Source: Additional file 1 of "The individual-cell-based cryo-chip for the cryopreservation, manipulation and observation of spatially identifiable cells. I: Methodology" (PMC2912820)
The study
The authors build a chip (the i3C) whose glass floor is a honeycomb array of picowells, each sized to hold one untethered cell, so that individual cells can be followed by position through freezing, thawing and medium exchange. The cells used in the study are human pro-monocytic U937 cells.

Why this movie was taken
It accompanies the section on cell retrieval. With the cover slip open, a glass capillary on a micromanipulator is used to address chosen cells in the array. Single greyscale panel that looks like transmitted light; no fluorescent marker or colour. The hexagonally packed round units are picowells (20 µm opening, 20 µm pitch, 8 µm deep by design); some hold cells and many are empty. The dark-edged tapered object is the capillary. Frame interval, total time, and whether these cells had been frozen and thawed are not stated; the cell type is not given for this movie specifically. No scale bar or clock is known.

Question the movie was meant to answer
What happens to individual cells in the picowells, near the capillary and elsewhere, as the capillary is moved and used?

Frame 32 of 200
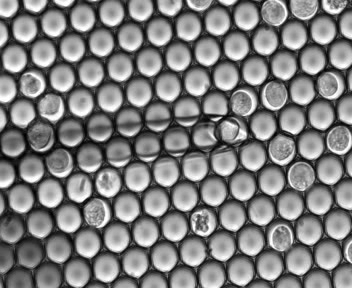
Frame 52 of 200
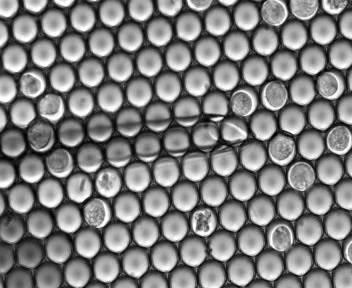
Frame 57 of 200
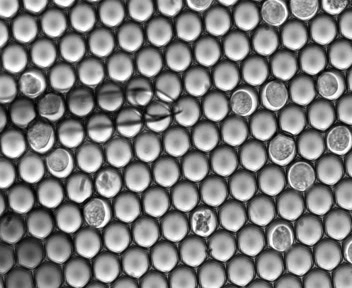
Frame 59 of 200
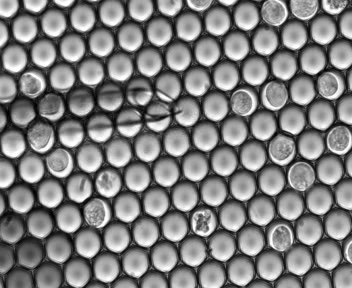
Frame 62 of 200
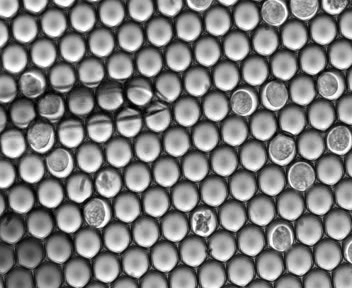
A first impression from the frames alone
The clump and the neighbouring cells report opposite flow changes when the first and third cells clear the mouth. Seen: when the first cell disappears (about frame 39), the folded clump abruptly returns partway toward its starting shape and the adjacent cell does not jump. When the third cell disappears (about frame 176), the next cell jumps toward the tip and the clump stays folded until the withdrawal. Inference: if a cell plugs the mouth and its passage releases flow, both exits should give the same sign of response. Either suction was lowered at the first exit, the flow was redirected (different tip and well geometry), or clump folding is not a simple readout of flow speed. My notes used the clump as a flow gauge without resolving this mismatch.

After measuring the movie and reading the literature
Debris and neighbour cells respond differently to suction
In one hand-operated film, a distant scrap of debris sprang partly back when the first cell slipped into the suction needle while most nearby cells barely moved, but when the third cell slipped in the next cell jumped toward the needle and the scrap stayed folded; the cause is untested and may simply be that the suction differed.

A glass capillary takes three cells in turn from a picowell array. The first reader saw a ragged clump three to four wells away spring back when the first cell vanished while neighbours stayed still; when the third cell vanished the next cell jumped and the clump did not.

What cannot be tested comes first: there is no pressure record, no tracer, no second film, and one exit of each type. The test that debris and cells report the same flow passed once and failed once.

The steps are real. Between frames 38 and 39 the clump loses about a quarter of its fold (0.98 to 0.72), its largest step in the film. Seven of nine tracked neighbours stay within 0.03 px; the adjacent cell moves 0.26 px toward the mouth, within 2 SD of its noise. Between 175 and 176 one of eight neighbours, the cell beside the emptied well, jumps about 1 px toward the mouth and moves another 1 px by 180. It holds until withdrawal and then recoils. The clump stays at 1.02 and opens to 0.62 only as the capillary leaves. Empty wells never step more than 0.15 px. No neighbour jumps away at either exit, so "opposite" is too strong.

The simplest cause is that suction fell at or after the first catch and persisted after the third. In the first ramp five of nine neighbours moved toward the mouth as the clump folded. After that catch four of nine drifted back while the clump opened, before the capillary left; over a matched span after the third catch the near cells did not drift back.

Against this, during the second ramp the clump refolded fully, yet two cells moved slightly away and a third stayed within noise, though two of these three had moved toward the mouth before. The clump also shares only two of the next cell's five largest steps. So it is not a simple flow gauge, one of the options the reader listed. Layout changed too, and the cell that jumped had just lost its neighbour. I put lower suction at 45%, with gauge behaviour and geometry sharing most of the rest.

The reader's premise that both exits must give one sign is therefore not secure, and plug release is neither shown nor excluded.

The paper uses the film only to illustrate retrieval; none of its eight figures shows the capillary. Later work treats residual suction as a practical issue. No biological response is shown: probably ordinary fluid mechanics, of low interest.

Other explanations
1. The clump is not a simple flow gauge (saturating, history-dependent or sensitive to flow direction), about 28%. For: full refolding in ramp 3 while D, E and H do not approach; index ceiling near 1.04 and 1.02-1.03 in the two ramps. Against: saturation cannot explain the drop at 39. The direction test at 176 is undecided: cosine +0.51 with late folding but +0.43 with the 39-60 relaxation.

2. Geometry or redirected flow, about 22%. For: mouth position and layout differ. C sits beside the emptied target well, moves only 0.49 px through ramp 3, then 0.98 px in one step, as if unshielded; the pattern of responding cells changes between ramps. The capillary also moved more at exit 3 (0.30 then -0.70 px, against -0.13 px at exit 1). Against: the tip is nearly still (shaft at most 0.5 px) from 39 to 52, when four cells and the clump relax. Not exclusive of the main reading.

3. Clump tethered to the first target, about 3%. No strand is seen and it refolds after that cell is gone.

4. Tracking, compression or drift artefact, about 2%. Both main steps are six or more times the largest empty-well step.

5. Active cell behaviour: not needed and not tested; no marker.

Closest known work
Nearest: PMC4746594 (passages read), automated single-cell isolation by micropipette. Same: suction reaches beyond the target, and a second valve to ambient pressure stops vacuum and flow quickly after each pick, so residual suction is a recognised issue. Differs: no tracking of neighbours or debris as the cell clears. What is left as new is only that one-film contrast.
PMC4208850 (passages read): simulated tip flow; cells with close neighbours excluded; no neighbour displacement.
PMC6187867 (passages read): a trapped cell lowers pipette current and pipette flow weakens with distance; no third-party gauges.
PMC5605504 (passages read): elastic capsules transiently block a constriction, at fixed flow rate; no neighbours.
Seven searches found no report of neighbour or debris responses at cell entry; they cover titles and abstracts only. My first draft said nine, which was wrong.

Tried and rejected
- Drift, near-repeated frames and compression: present but do not make the steps.
- One shared flow for clump and cells throughout: holds in ramp 1, fails in ramp 3. The high ramp 1 and relaxation correlations are monotonic trends and are no longer used as main evidence; the same table gives D r = +0.94 in ramp 3, the reverse of ramp 1, which my first draft left out.
- Saturation as full answer: direction test ambiguous.
- Capillary jolt: shaft moved -0.13 px at 38-39, +0.30 at 175-176 and -0.70 at 176-178. It may add to C's jump but does not sustain it.
- Summed sub-pixel tracks build up drift of up to about 0.9 px in empty wells; replaced by direct start-to-end registration with 7 empty wells as null.

